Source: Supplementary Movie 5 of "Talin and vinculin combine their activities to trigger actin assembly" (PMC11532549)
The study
The authors use purified proteins and cultured cells to test what talin and vinculin, two focal adhesion proteins that bind actin, do to actin when they are bound to each other. Both are normally autoinhibited, so mutants are used: TΔ1ΔAI (talin without its autoinhibitory region and with one vinculin binding site exposed) and V1ab4 (vinculin with its head-tail contacts weakened).

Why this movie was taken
It is one of several three-colour recordings following the three proteins at once. There are no cells. Talin and vinculin were premixed, diluted to 10 nM and 50 nM, and stuck non-specifically to PLL-PEG-coated glass; 0.8 µM actin was then added. TIRF microscopy. Panels, left to right: TΔ1ΔAI (Alexa594), V1ab4 (Alexa647), actin (Alexa488), and merge (talin red, vinculin cyan, actin green). The printed clock runs from 0 to 1770 s over 60 frames, about 30 s apart. A scale bar is drawn; its length is not stated.

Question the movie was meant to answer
How does the actin signal change over time, and where is it relative to the talin and vinculin signals?

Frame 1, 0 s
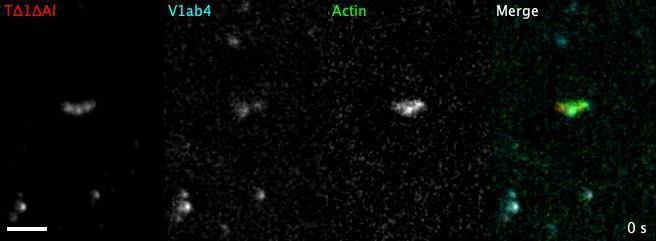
Talin and vinculin form part of the link between integrins and actin in focal adhesions. In cells, talin's head binds integrin and its rod carries actin- and vinculin-binding sites. Vinculin's head docks on an exposed rod site and its tail binds F-actin. Each protein normally folds up and hides these sites. TΔ1ΔAI and V1ab4 loosen that inhibition, so the two can bind without force or membrane. The assay asks what surface-held complexes do to actin. At 0.8 µM, actin is probably above the barbed-end critical concentration but nucleates slowly by itself, so local filament growth could reflect nucleation by the complexes, or capture and bundling of filaments formed in solution.

Already at clock zero, actin has gathered at one elongated talin assembly, where vinculin is present but weak; talin extends slightly past the actin at one end. The compact spots elsewhere carry both talin and vinculin with little or no actin above background, and one faint spot shows vinculin without clear talin. So the complexes start out unequal in actin. The actin-rich one may be a cluster that recruited actin early, or a short bundle coated with talin; one frame cannot separate these, and individual filaments are not resolved.

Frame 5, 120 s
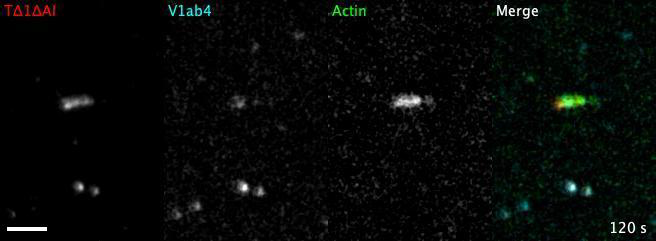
Actin has begun to reach past the talin assembly at one end, the end opposite the talin-rich tip. Until 60 s, actin stays within the length of the talin assembly. At 90 s a faint actin patch appears just beyond that end, and by 120 s a dim actin tail nearly joins it, with no clear talin and at most a trace of vinculin. The tail probably contains fewer filaments than the body. It could be filaments elongating out of the assembly, perhaps with barbed ends outward, or a filament captured from solution; its detached first appearance keeps capture possible. The body also straightens slightly, as bundling could do, but its actin does not clearly brighten.

Some compact talin–vinculin complexes come and go: a bright one is gone by 60 s, and another lands beside a persistent one by 120 s. So some are only loosely held. The persistent complex carries a trace of actin, just above background when its frames are averaged, and the newcomer none. Having both proteins has therefore not yet been enough to build up clear actin here.

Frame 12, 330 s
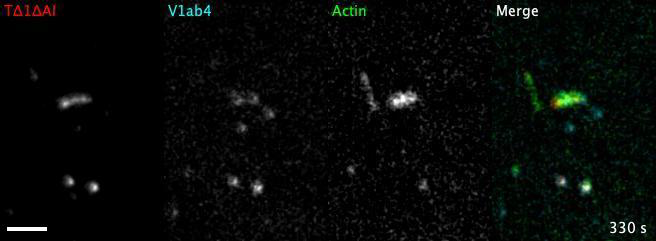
Actin now builds a second structure beside the elongated assembly, with a faint talin spot at its far end and no clear vinculin. A weak actin patch sits there by 150 s, clear talin joins it by 180 s, and by 210 s the actin is already a thin streak, which keeps lengthening to 330 s. Talin stays at the far end while actin extends away from it, so this is probably elongation of a filament held near one end, perhaps its pointed end. Because talin becomes clear only after the actin, talin may have bound an existing short filament rather than started it. Stepwise landing of a filament from solution is not excluded.

A compact complex also recruits actin. Its actin rises about fourfold between 270 and 330 s, as its own talin grows by about 60% and its vinculin by less; its neighbour, also carrying both, does not change. The complex could be clustering more molecules that then bind or nucleate actin, or a small talin–vinculin–actin assembly could have joined it from solution. No filament extends from it yet.

The older assembly has lost its actin tail by 240 s, so that extension was not stable. Vinculin now occupies more of the assembly, including that end, but its actin has not clearly increased.

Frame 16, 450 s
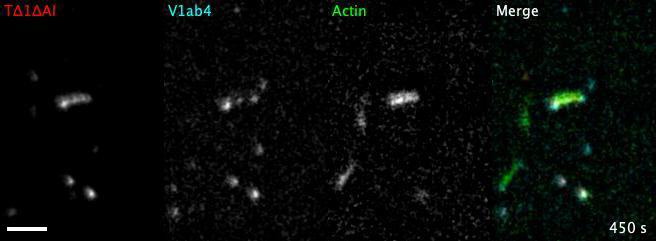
Actin forms a third structure, away from the elongated assembly. A compact patch at 330 s becomes a broad, reorienting smear and by 450 s a distinct streak. No clear talin marks it, and only faint vinculin appears near its ends. It probably grew from a short filament loosely attached to the surface, though landing of a longer one is possible. Visible talin is therefore not needed everywhere.

The second structure swings rather than steadily elongating: its free end touches the older assembly at 390 s, then leaves. That suits a flexible filament held at few points, too briefly to be bundled in. A second faint talin spot seems to shift with it, so talin may also bind along its side.

Vinculin abruptly brightens at the older assembly's talin-rich tip between 420 and 450 s, perhaps by docking on talin, without an obvious actin increase.

The compact complex keeps the actin it recruited: the signal varies from frame to frame but stays several times its early level, with talin and vinculin also holding, and no filament extends. So it retains a small amount of actin that is not visibly elongating, such as bound monomers, a nucleus or a very short filament. The whole complex also shifts by roughly its own width at 420 s, which suggests a flexible or changing attachment to the surface.

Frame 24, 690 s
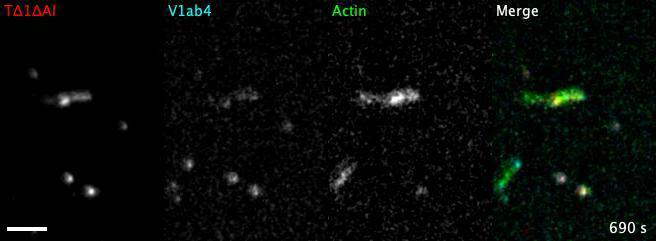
The second actin filament or small bundle has probably been captured by the older assembly. It lies separate at 480 s, but by 540 s its former place is empty and an actin tail runs from the assembly's talin-rich tip. The tail pivots at this junction, from one side of the assembly's line at 540 s to the other at 630 s, then lies roughly in line and persists to 690 s, unlike the tail lost earlier. Faint talin now extends into it, so talin may crosslink or coat the overlap. New growth from the tip, with loss of the free filament, remains possible.

The talin spot where that filament seemed to be held stays behind, so it was not a firm anchorage. Vinculin at the assembly fades while the join persists, so its burst at the tip was transient, and strong vinculin signal is not needed to keep the link.

The third structure keeps a similar visible length, with one end at the edge of the recorded area, but gains vinculin, at one end by 480 s and the other by 600 s, without clear talin. V1ab4 may bind this actin directly through its tail.

The actin-carrying compact complex holds its actin steadily through this whole period without sending out a filament, while its neighbour stays without clear actin. Recruiting actin and elongating a filament are therefore separate steps here.

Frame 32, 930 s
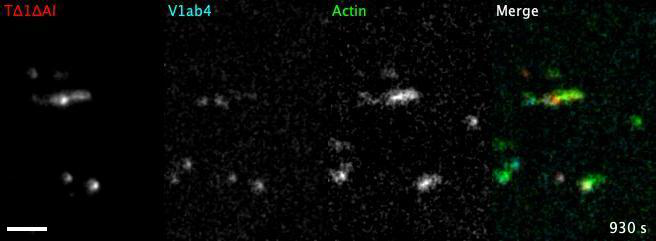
The compact talin–vinculin complex that has held actin since about 300 s now starts to extend a filament, after a delay of roughly eight minutes. Its actin rises between 780 and 810 s to about twice its earlier average, just as the complex shifts back to where it lay before 420 s. By 870–900 s a short streak extends to one side with talin at its base. Talin and vinculin do not increase in step with it, so more recruited protein is not the obvious trigger. A retained nucleus may have been released to grow: in other work vinculin nucleates filaments whose barbed ends are capped, and V1ab4 slows barbed-end growth [PMC12757075]. Capture of a short filament that also tugs the complex is the alternative. Its neighbour still has talin but has lost about half its vinculin and stays without clear actin.

The older assembly keeps its actin tail, which flexes at the junction. Talin reaches the tail's far end by 840 s and vinculin by 870 s, while actin does not clearly increase. Both proteins are therefore probably decorating existing actin, perhaps steadying its attachment.

The third structure's actin condenses toward one end from 810 s, with vinculin strongest at the other. It may be folding, bundling or partly leaving the evanescent field. A small talin–vinculin–actin patch also appears beside the older assembly by 750 s and persists.

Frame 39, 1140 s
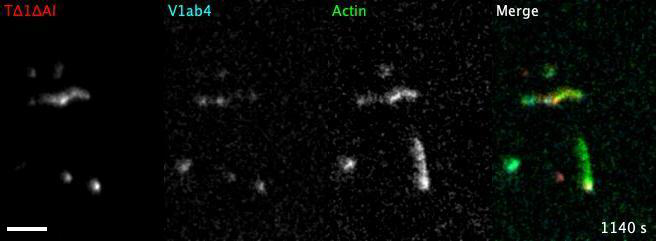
The talin–vinculin complex that gained actin now anchors a growing filament or thin bundle. Its actin lengthens steadily through the interval, and at 1140 s is slightly more than twice its 930 s length. This favours elongation over the landing of a full-length filament, though the initial seed could still have been captured. Meanwhile the actin swings through a wide angle about the complex, so one end is probably held there while the other is free. The free end is likely the growing barbed end, because known pointed ends grow much more slowly [PMC4375888]; insertion at the base is not excluded. Both proteins stay compact at the base rather than spreading along the new actin. The neighbouring complex remains without clear actin.

The third structure collapses: its two vinculin-marked ends become one vinculin–actin spot by 1140 s, with only a trace of talin. The spot's total actin then roughly matches that of the earlier streak, which favours folding or clustering over loss of actin, although part of it may have lain outside the recorded area on the way. The older assembly keeps its tail and bends, talin and actin together, so they remain coupled.

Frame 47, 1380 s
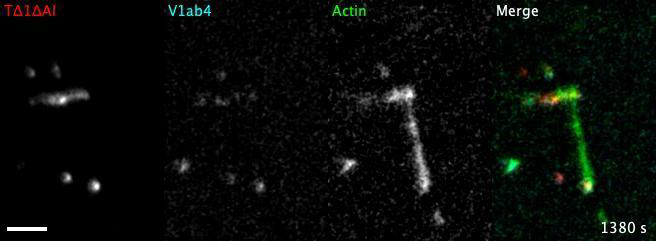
The talin–vinculin complex's actin keeps elongating without a clear pause. Its free end advances steadily and reaches the older assembly at about 1290 s, and the two appear joined at 1350 and 1380 s. Both proteins stay compact at the base, with neither clear along the new actin. This fits a held base and a free, probably barbed, growing end, though insertion at the base remains possible.

The filament or thin bundle now keeps a nearly constant angle, unlike its earlier wide swing, so the older assembly's talin-coated end has probably captured it, making a bridge between two sites. Once the two are joined, the length of actin between them stays constant, so new subunits are not being fed in at the base. Actin brightens at that corner, probably from overlap, without added talin or vinculin. Simple crossing without binding is not excluded.

The neighbouring complex still lacks clear actin. A small actin patch without visible talin or vinculin appears beyond the base by 1290 s and shifts closer, perhaps a loosely held short filament.

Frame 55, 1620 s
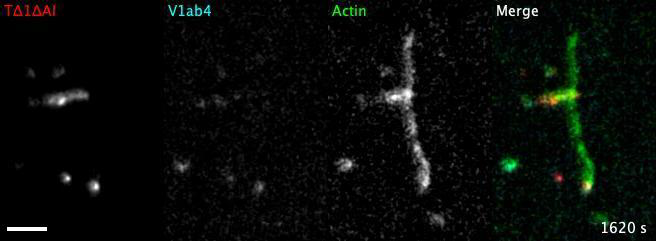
The filament or thin bundle keeps elongating past the older assembly. A short actin stub beyond the crossing at 1410 s lengthens fairly steadily to 1620 s, reaching about four-fifths of the length of the segment between base and assembly. It continues the same line, advances about as fast as the tip did before the crossing, and appears where that tip would by then be expected, so it is probably the same filament growing at its free, likely barbed, tip. It is about a third dimmer than the older segment, perhaps because it lies higher in the evanescent field or because that segment is bundled. A new filament starting at the assembly is less likely but possible. If the talin-rich assembly holds the filament, it does so by its side without blocking the growing end, which refines my earlier idea that the end was captured.

The crossing stays in place while the new segment tilts and the older part bows near the base, suggesting two flexible attachment points. The length of actin between them does not change, so the bow reflects bending rather than insertion at the base.

Talin and vinculin remain compact at the base and neither clearly follows the new actin, so elongation does not require visible coating along the filament. The neighbouring complex still lacks clear actin.

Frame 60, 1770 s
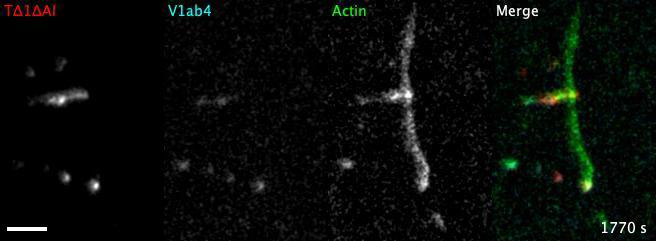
The filament or thin bundle keeps elongating at its far end, so its tip is still able to add actin and is probably a free barbed end. The tip barely moves until 1650 s, then advances to 1740 s, when it reaches the edge of the recorded area; growth after that cannot be judged. The segment beyond the older assembly is now nearly as long as the one between assembly and base.

The crossing and base hold their positions while the bow between them changes shape without growing steadily. That fits thermal bending between two attachments and weakens insertion at the base.

A spot carrying vinculin and faint talin lies beside the filament at 1710 s. A similar spot appears elsewhere at 1740 s and none remains by 1770 s, so any contact was brief. Talin and vinculin stay mainly at the base and older assembly. The neighbouring complex ends without clear actin, so co-localisation permits actin assembly or capture here but does not guarantee it.

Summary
Talin exposes a site for vinculin's head, and both proteins can bind F-actin. The mutants are loosened so that surface-held complexes can do this without integrin or force. At 0 s, one elongated talin assembly already held actin, while compact talin–vinculin complexes held little or none. A separate filament or small bundle lengthened near a talin spot by 330 s and was probably captured by the older assembly by 540 s. Talin and then vinculin spread along that joined tail by 870 s. Another actin structure, marked mainly by vinculin, collapsed into a spot by 1140 s. One compact complex recruited actin at 270–330 s, as its talin and vinculin also rose, and held it for about eight minutes with no visible filament. From 810 s its actin doubled and a filament or thin bundle emerged, then grew steadily. Its free end swung, met the older assembly at about 1290 s, and grew past it from 1410 s, reaching the edge of the recorded area by 1740 s. Both proteins stayed at its base. A neighbouring complex never gained clear actin.

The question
The movie answers this largely for one complex. There actin changes in two stages: recruitment at 270–330 s onto the talin–vinculin spot, then, after a delay, elongation away from it from 810 s. Neither protein clearly follows the new actin (930, 1380 and 1770 s). Growth is nearly steady from 960 to 1620 s, about one scale-bar length every three minutes, and the stretch between base and crossing keeps its length after 1290 s, so growth is at the far, probably barbed, end. Actin also overlaps the elongated, talin-rich assembly throughout, with weak, variable vinculin. The match is incomplete: one complex carrying both proteins lacks clear actin, and some actin has no clear talin (450, 930 s). Nucleation versus capture of a small seed and filament number remain unresolved, and there is no control without talin and vinculin here.

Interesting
1. The complex holds actin for about eight minutes before it grows a filament. It may keep a nucleus blocked at its barbed end and then let go: in other work vinculin nucleates filaments capped at their barbed ends [PMC12757075]. The delay is clear; its cause is a guess, and capture of a seed at 810 s is possible. Counting actin molecules during the delay, and adding a barbed-end marker, would test it.

2. Two neighbouring complexes carry both proteins, yet only one recruits actin. The successful one gained talin and vinculin as actin arrived; the other did not, and later lost over half its vinculin. A threshold in molecule number could explain this, as could arrival of a ready-made cluster. With two complexes, confidence is low. Photobleaching counts across many complexes would test it.

3. The older assembly seems to hold the passing filament's side while its far tip grows, so it could link actin without capping it. I am moderately sure, because the crossing stays put from 1410 s while the tip keeps its speed, but surface sticking is possible. In a companion recording, a filament captured at a complex keeps nearly the same length instead, so how a filament is held may decide whether it grows. Gentle flow, and actin-binding mutants of talin or vinculin, would test the link.

